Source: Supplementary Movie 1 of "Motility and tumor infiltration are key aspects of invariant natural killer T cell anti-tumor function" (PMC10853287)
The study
The authors use intravital imaging in living, anaesthetised mice to follow invariant natural killer T (iNKT) cells, a type of innate-like T cell, in and around implanted tumours, and test what in the tumour environment affects their entry, movement and activation.

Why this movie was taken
It is part of the basic description of the mouse's own (host, not transferred) iNKT cells, with no treatment. MC38 tumour cells expressing mCherry (red) were injected under the back skin of Vα14 Tg Cxcr6-Gfp mice, whose iNKT cells express GFP (green). Tumours were about 10 days old and were viewed by two-photon microscopy through a dorsal window chamber. Two panels play side by side: left, tumour periphery; right, inside the tumour. The printed clock (h:mm:ss) runs from 0 to 19 min 5 s over 300 frames, about 3.8 s per frame (the methods state 2.5 s). Scale bar 20 µm in each panel.

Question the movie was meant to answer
How do host iNKT cells move at the tumour periphery and inside the tumour, and does their movement differ between the two places?

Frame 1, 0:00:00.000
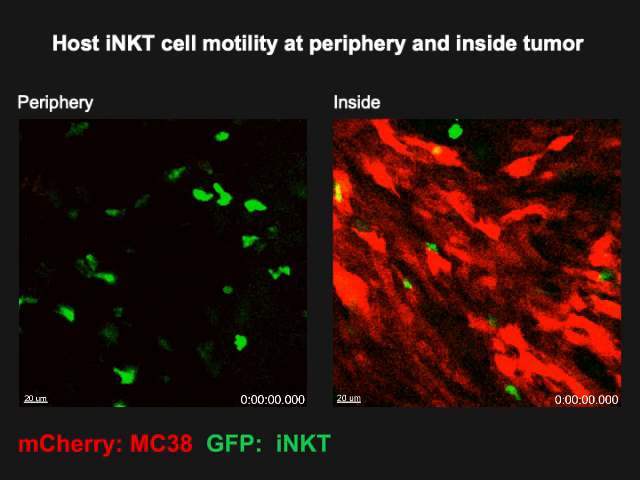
Invariant NKT cells are innate-like T cells whose semi-invariant Vα14 receptor recognises lipids on CD1d. In other tissues, such as liver, they patrol by amoeboid crawling, in which actin pushes out the front and myosin contracts the rear, and they slow or stop when they receive antigen or strong adhesive signals. Here GFP reports Cxcr6 expression; the Vα14 transgene makes most such cells iNKT, although other activated T cells or innate lymphocytes can also express it. The movie asks whether these resident host cells crawl differently beside the tumour than among its cells.

At the periphery, roughly twenty iNKT cells occupy tissue almost free of mCherry. Many are elongated, lobed or bent, shapes expected of polarised, crawling lymphocytes. Inside, elongated MC38 cells lie in dense, roughly parallel bundles, and fewer iNKT cells are visible. Several are small and compact, squeezed between or against tumour cells, while one round cell sits in an mCherry-poor gap. Where GFP and mCherry overlap, the cells may be touching or merely stacked in depth.

The tumour has therefore been entered, but sparsely in this field. Shape alone cannot show speed; confinement, adhesion or antigen-driven arrest could each produce compact cells, so displacement must decide whether they are moving.

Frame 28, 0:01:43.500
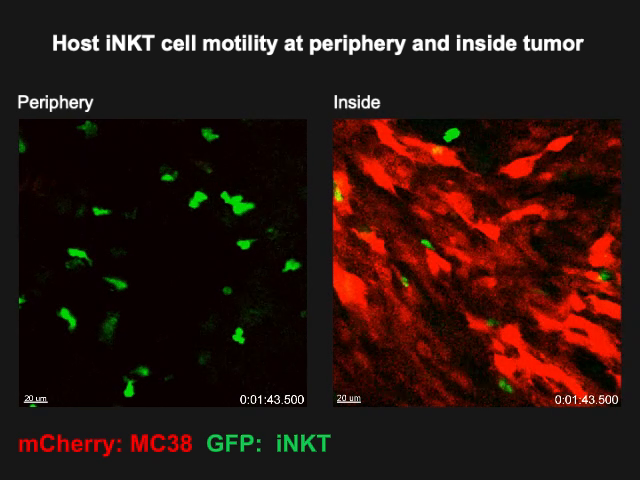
The peripheral iNKT cells are crawling actively. Over 1.7 min several travel about 9-11 µm (roughly 5-6 µm/min), in different directions and with changing outlines, while one small round cell stays put, so tissue drift cannot explain the movement. One cell extends a narrow process and then shortens again, as expected if actin protrusion alternates with myosin-driven contraction. Two neighbours converge until their GFP merges, by contact or by overlap in depth. Lower down, a branched GFP shape resolves into two bodies, most likely overlapping cells parting, since division would take far longer.

Inside, movement is smaller and more uneven. The MC38 cells hold position, giving a fixed reference: two iNKT cells shift about 6-8 µm, the one in the mCherry-poor gap elongates and moves about 4 µm, and others barely move. Compact shape therefore does not mean arrest. Tight packing, adhesion or local antigen could each slow them, and this short interval cannot separate these.

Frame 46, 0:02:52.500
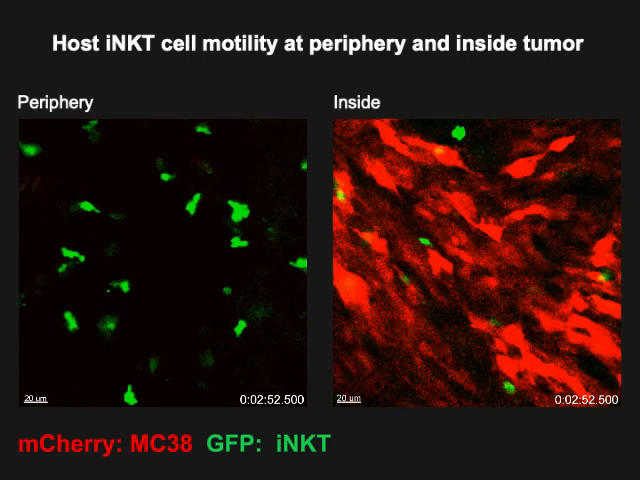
The peripheral iNKT cells keep crawling while the intratumoral ones largely hold position, so the contrast is sharper. At the periphery, one cell moves about 11 µm in 1.15 min, roughly 9-10 µm/min, trailing a thin tail. This fits a polarised cell whose rear adhesions release late while myosin pulls the body forward. Others move about 5-8 µm in different directions and some cross the field's edge, which looks more like searching than a shared chemotactic pull. The small round cell remains still. The pair that converged stays joined and draws into one compact mass, making contact more plausible, though stacking in depth is still possible.

Inside, most iNKT cells shift only about 2-4 µm, little more than the slight drift of neighbouring MC38 cells. Their outlines still change, so they are probably probing without advancing. The cell in the mCherry-poor gap moves about 4-6 µm and rounds up. Its greater movement where tumour cells are sparse hints at confinement, but one cell cannot exclude adhesion or antigen-driven slowing.

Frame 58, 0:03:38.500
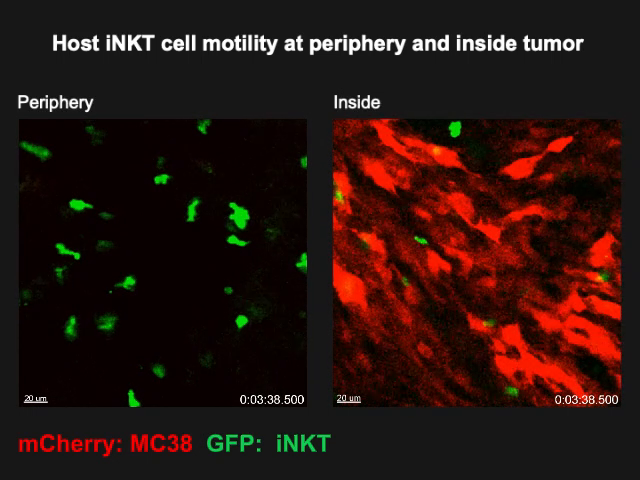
The peripheral iNKT cells keep cycling between extending and contracting as they crawl. The cell that trailed a thin tail has moved its body about 6 µm in 46 s (roughly 8 µm/min), and the tail is now largely gone, supporting delayed rear release. Another stretches into a long, narrow body, while one near the still, small round cell becomes compact yet shifts about 5 µm. A dim cell brightens as it moves, probably entering the focal plane rather than raising Cxcr6 expression within seconds.

Inside, the cell in the mCherry-poor gap elongates again and moves about 4-5 µm, a pace approaching that of many peripheral cells. Among the MC38 bundles, some iNKT cells barely move and others shift about 3-4 µm. One thins into a rod along the tumour-cell axis, as expected if it is squeezing through a narrow seam. Local packing or aligned matrix probably guides it, but adhesion or antigen could still limit its progress. The movement contrast therefore persists, with motility uneven rather than uniformly arrested inside.

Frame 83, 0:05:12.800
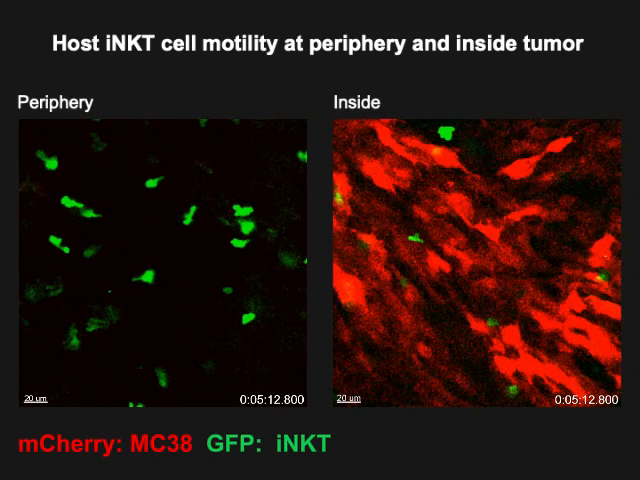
The peripheral iNKT cells keep crawling on independent paths, which still favours searching over a shared pull. In 1.57 min one cell advances about 17 µm (roughly 11 µm/min), its broad body leading a thin tail, as expected of front protrusion with rear contraction. Another moves about 14 µm and changes from elongated to compact. A dim cell brightens as it travels about 14 µm and comes up behind a neighbour; the two may touch or only overlap in depth. The compact GFP mass opens into two bodies, so it was probably separate cells in transient contact or overlap, not a stable fusion. The small round cell still does not move.

Inside, the cell in the mCherry-poor gap moves about 8 µm (5 µm/min), and the rod-shaped cell advances about 5 µm between MC38 cells before becoming angular and branched, probably probing the next gap. A dim GFP body overlying a large MC38 cell gains a second lobe about 14 µm further along that tumour cell from about 4:10, and by now the two lobes carry nearly equal GFP, joined by a neck. This looks like one cell passing through a narrow gap, though two cells changing depth would look similar. Others shift less than 3 µm. Slow passage is therefore possible here; confinement remains plausible, but adhesion or antigen could still hold the near-stationary cells.

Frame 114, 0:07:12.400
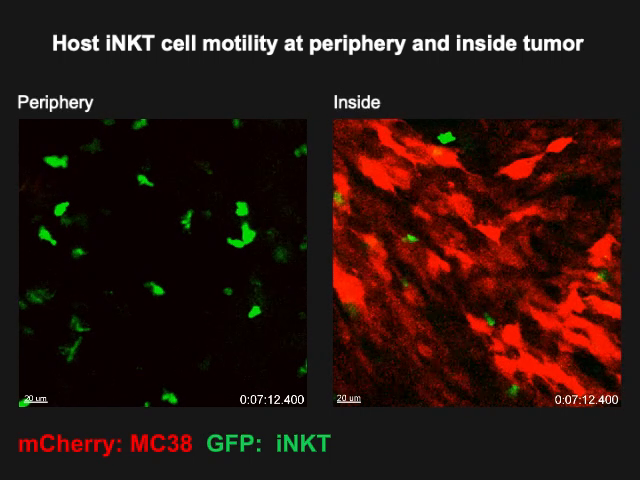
The peripheral iNKT cells keep crawling, and one now shows how they steer. The central cell with a thin tail splits its front into opposing protrusions, then moves its body into one while the other shrinks back. It ends compact about 12 µm away (roughly 6 µm/min), as expected when competing actin fronts resolve into one and myosin retracts the loser. Others advance about 9-18 µm on separate paths. The dim cell that came up behind a neighbour fades as both travel on, probably by leaving the focal plane. In the right-hand trio, two cells draw together until their GFP merges, by contact or overlap, while the small round cell stays put.

Inside, one iNKT cell makes clear progress: the two-lobed GFP over the large MC38 cell empties from its first lobe into its second by about 6:30, then advances about 5 µm past the tumour cell's end, while that tumour cell holds still. A cell body flowing through a tight gap would do this; two cells at changing depths remain possible. Most others shift less than 4 µm in 2 min, including the angular cell, which reshapes between MC38 cells. The gap cell slows to about 2 µm/min although its surroundings look unchanged, so visible tumour-cell packing alone does not set its speed; unlabelled matrix, adhesion, antigen or intrinsic pausing could contribute.

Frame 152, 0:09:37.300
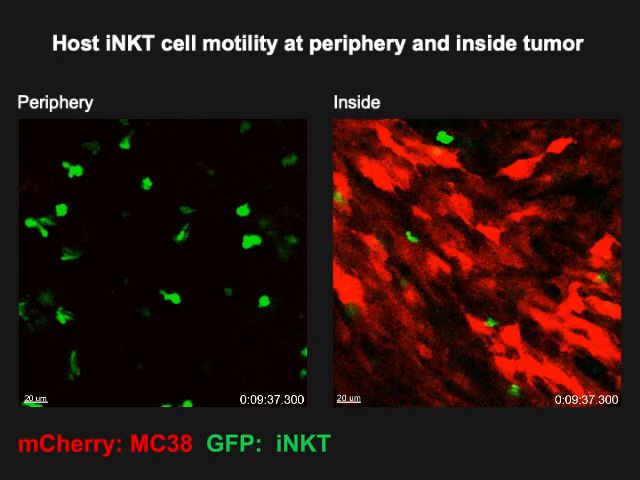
The peripheral iNKT cells are alternating between runs and pauses, so motility differs between neighbours even outside the tumour. The central cell runs about 16 µm in 2.4 min (roughly 6-7 µm/min), again stretching into a broad front with a narrow tail, and another near the upper left covers a similar distance. Yet a few bright cells shift only about 1-3 µm while rounding up. A dim cell travels about 17 µm to the rear of a neighbour; their GFP briefly meets, then a gap reopens, so any contact did not stop either cell. The merged pair condenses without separating.

Inside, slowing is nearly general: most iNKT cells move less than about 3 µm. The gap cell changes outline but has almost no net displacement, and one among the MC38 cells bends into a hook in place. Their cytoskeletons are therefore active without producing travel, probably because of adhesion, antigen or unlabelled matrix; long intrinsic pauses also remain possible. The stalled gap cell further weakens tumour-cell crowding as the sole explanation.

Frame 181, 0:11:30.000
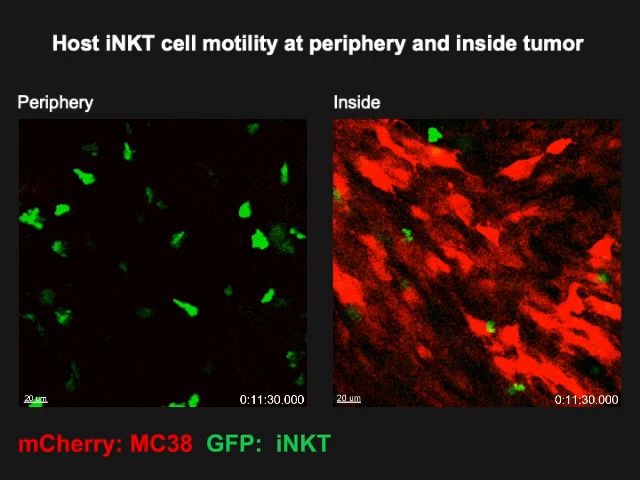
Persistence now separates the two populations more clearly than shape change does. At the periphery, the central iNKT cell keeps one front-rear axis, advancing about 16 µm in 1.9 min (roughly 8-9 µm/min) with a broad front and a longer tail. This suggests that actin protrusion stays at a single front while myosin and slow adhesion release act at the rear. Others move about 6-11 µm in different directions, but a bright compact cell at the left and the small round cell stay put. The merged pair travels about 7 µm as one lobed mass, so contact, if real, has not stopped it.

Inside, the gap cell resumes crawling, covering about 8 µm (4-5 µm/min) beside unchanged MC38 cells. Its earlier stall was therefore a pause, which makes durable antigen arrest less likely for this cell. The hooked cell branches between tumour cells but shifts only about 4-5 µm, and the others move 4 µm or less. Adhesion, local matrix or antigen could still limit these.

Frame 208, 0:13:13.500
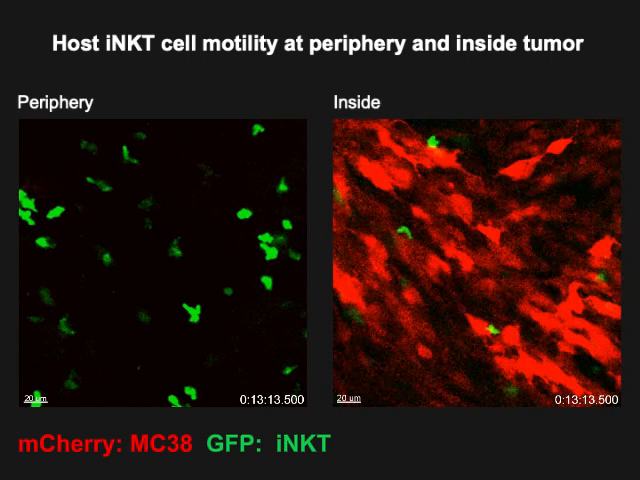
The leading peripheral iNKT cell has lost its single-front polarity and stalled. Its front forks by about 12:04, and it then keeps a Y shape, with little net advance for over a minute. Competing actin fronts probably pull against each other while the rear stays extended; unlike the earlier fork, neither front has won yet. Its neighbours keep moving: an upper-left cell thins and dims over about 15 µm, while a dim central cell brightens over a similar distance, most likely by changing depth. The merged mass opens into two lobes joined by a narrow bridge, favouring loosely associated cells over stable fusion. The left-hand cell that had stayed put shifts about 5 µm, so it had only paused.

Inside, the gap cell moves about 6 µm (3-4 µm/min) to the edge of an MC38 bundle, where contact or depth overlap is possible. The branched cell re-forms a hook, and most others shift 3 µm or less. Thus stalling occurs in both places, but sustained runs remain largely peripheral; its cause inside remains unresolved.

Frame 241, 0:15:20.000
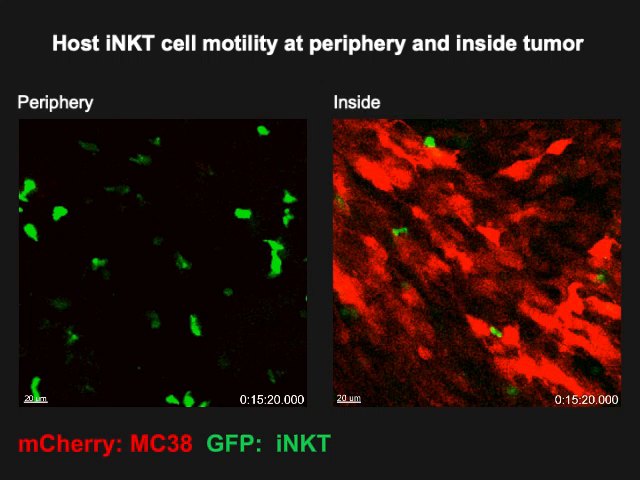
The stalled peripheral iNKT cell has resolved its fork and regained a single axis. The front pointing away from the small round cell lengthens, while by about 14:18 the competing front and the old tail have both shortened into the body, which then slides about 11 µm (roughly 5 µm/min) along the winning front. Its course has turned by about 50° from the earlier run, so the fork again served to steer, probably because one actin front outlasted the other and myosin drew in the rest. Neighbours cover about 13-16 µm on separate paths, but one bright cell and the small round cell barely move. A cell near the two-lobed mass travels about 11-13 µm into it, and their GFP merges, by contact or overlap in depth.

Inside, no tracked iNKT cell shifts more than about 5 µm, against almost unchanged MC38 cells. The gap cell becomes round and slows at the bundle edge, perhaps through adhesion or antigen contact, though it has paused before. The hooked cell becomes a dumbbell with a thin waist, suggesting constriction in a narrow seam; two overlapping cells are also possible. Another, bent at first, straightens into a rod lodged between two MC38 cells. Remodelling without travel thus persists there.

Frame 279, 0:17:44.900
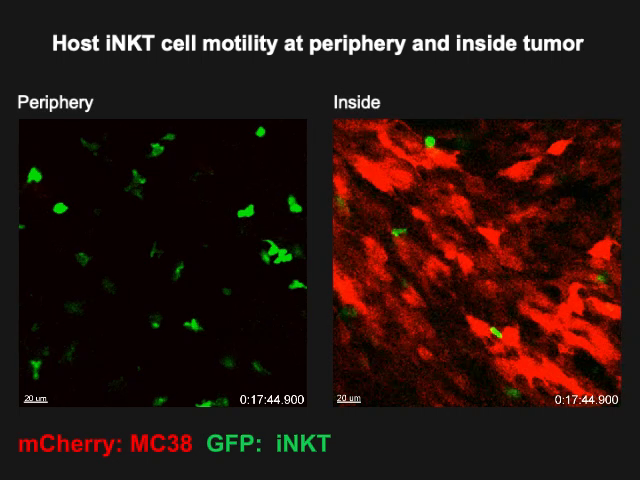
The periphery and the tumour interior now differ strongly in how far iNKT cells travel. Several peripheral cells cover about 13-17 µm in 2.4 min (roughly 5-7 µm/min). Two neighbours advance in parallel, by chance or along a shared matrix track. The central cell that had just regained a single axis sprouts several protrusions and shifts only about 3 µm, as expected when competing actin fronts leave no leader; the small round cell nearby is still stationary. The merged GFP mass opens into at least three lobes, strengthening the case for several clustered cells rather than fusion.

Inside, tracked iNKT cells shift about 2 µm or less. The gap cell stays round beside the bundle with almost no displacement, so it has probably lost polarity; adhesion or antigen engagement becomes somewhat more plausible as the stop lengthens, though GFP cannot report activation. The dumbbell reshapes slightly without separating, favouring one cell. Another stays a straight rod that spans from one MC38 cell to the next, with GFP and mCherry overlapping at its ends, so it may be wedged or adherent between them. Remodelling is now fading along with travel.

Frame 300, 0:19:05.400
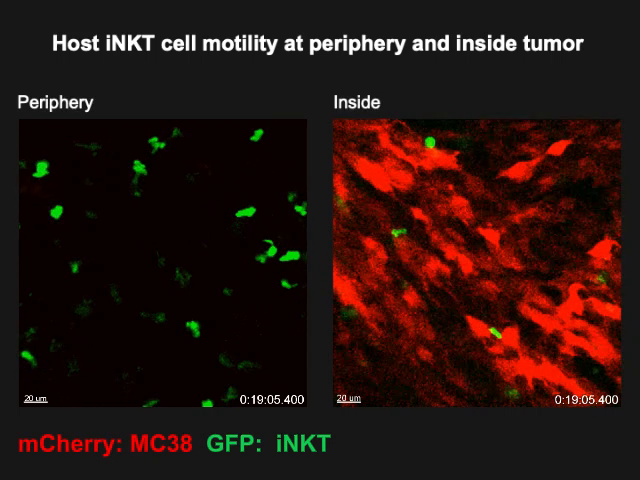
The peripheral iNKT cells keep travelling, and their apparent cluster now breaks up. By about 18:24 one body has pulled clear of the merged mass, ending about 5-6 µm further on with a clean gap behind it. That makes fusion unlikely; whether the cells truly touched or only overlapped in depth stays open. Elsewhere, cells move about 8-11 µm in 1.3 min (roughly 6-8 µm/min) on separate paths. The multi-protrusion cell gathers into a compact, lobed body but shifts only about 2-3 µm, so it has not yet established a productive front. The small round cell has stayed put throughout.

Inside, the tracked iNKT cells shift 1 µm or less. The gap cell remains round and the rod and dumbbell-like cells barely change shape, so remodelling stays as quiet as travel. In these fields, then, host iNKT cells search actively beside the tumour but mostly make slow, intermittent progress within it. Confinement, adhesion and antigen engagement all remain possible causes, since GFP reports neither CD1d recognition nor activation.

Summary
Polarised lymphocytes crawl by pushing out an actin-rich front and contracting the rear with myosin; adhesion, tissue geometry and antigen can slow them. From the start, peripheral iNKT cells (GFP reporting Cxcr6) travelled on independent paths with no shared direction. Their typical net progress was about 4 µm/min over two-minute windows, with runs of 5-9 and up to about 11 µm/min. Their fronts competed: one cell resolved a fork by 7:12, forked again and stalled as a Y around 12:04-13:13, then let one of the two fronts win and moved off on a new heading by 15:20. Other cells paused, and a small round one never moved. A cluster changed membership and released one body by 18:24.

Inside, MC38 cells stayed largely in place, so they served as a fixed reference. iNKT cells there were sparser and mostly shifted only a few micrometres between views, often reshaping without advancing. A dim one appeared to pass its body about 14 µm along an MC38 cell, from one lobe into another, between about 4:10 and 6:30. The cell in the mCherry-poor gap stalled by 9:37, resumed by 11:30, reached a tumour bundle by 13:13, and was round and nearly still from 15:20.

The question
The movie partly answers it. The difference in movement is clear in these fields: typical net progress over two minutes was about four times greater at the periphery (about 4 µm/min) than inside (about 1 µm/min). Roughly three quarters of the inside two-minute windows, but only about a fifth of the peripheral ones, were slower than 2 µm/min, so the populations overlap. Between 0:00 and 19:05, four traceable inside cells shifted about 10 µm or less, while two reached roughly 22-31 µm net, a distance many peripheral cells would cover within several minutes. The intervals ending at 9:37 and 17:44 show the contrast best. One field per site, few inside cells, and movement in depth prevent a general estimate. The movie does not show why cells slow.

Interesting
First, one slow inside cell moved roughly along the MC38 axis for about 31 µm before stopping near 15:20, narrowing into a rod on the way, and the dim two-lobed cell also passed along a tumour cell. Contact guidance through matrix seams could explain this; I am moderately sure of the first path, less sure that the two lobes were one cell, and unsure of the cause. Collagen second-harmonic imaging, track-to-fibre angles and volume imaging would test it.

Second, the gap cell became round and stopped at a bundle after crawling there. Tumour contact or CD1d recognition might have arrested it, but it had paused earlier without obvious contact, so confidence is low. In liver, cytokines can also arrest iNKT cells without CD1d [PMC4438604]. Calcium or Nur77 reporters, CD1d blockade, CD1d-deficient tumours and integrin blockade could separate activation from adhesion and physical trapping.

Third, bright compact cells at the periphery barely moved from 9:37 to 19:05 while neighbours ran past, and the small round cell stayed put throughout. They could be adherent or antigen-engaged iNKT cells, or other Cxcr6-expressing cells; resting iNKT cells in joints, which lie outside vessels, are also stationary [PMC4438604]. I am fairly sure of the arrest but not of their identity; CD1d-tetramer staining and labelling of antigen-presenting cells and vessels would help.

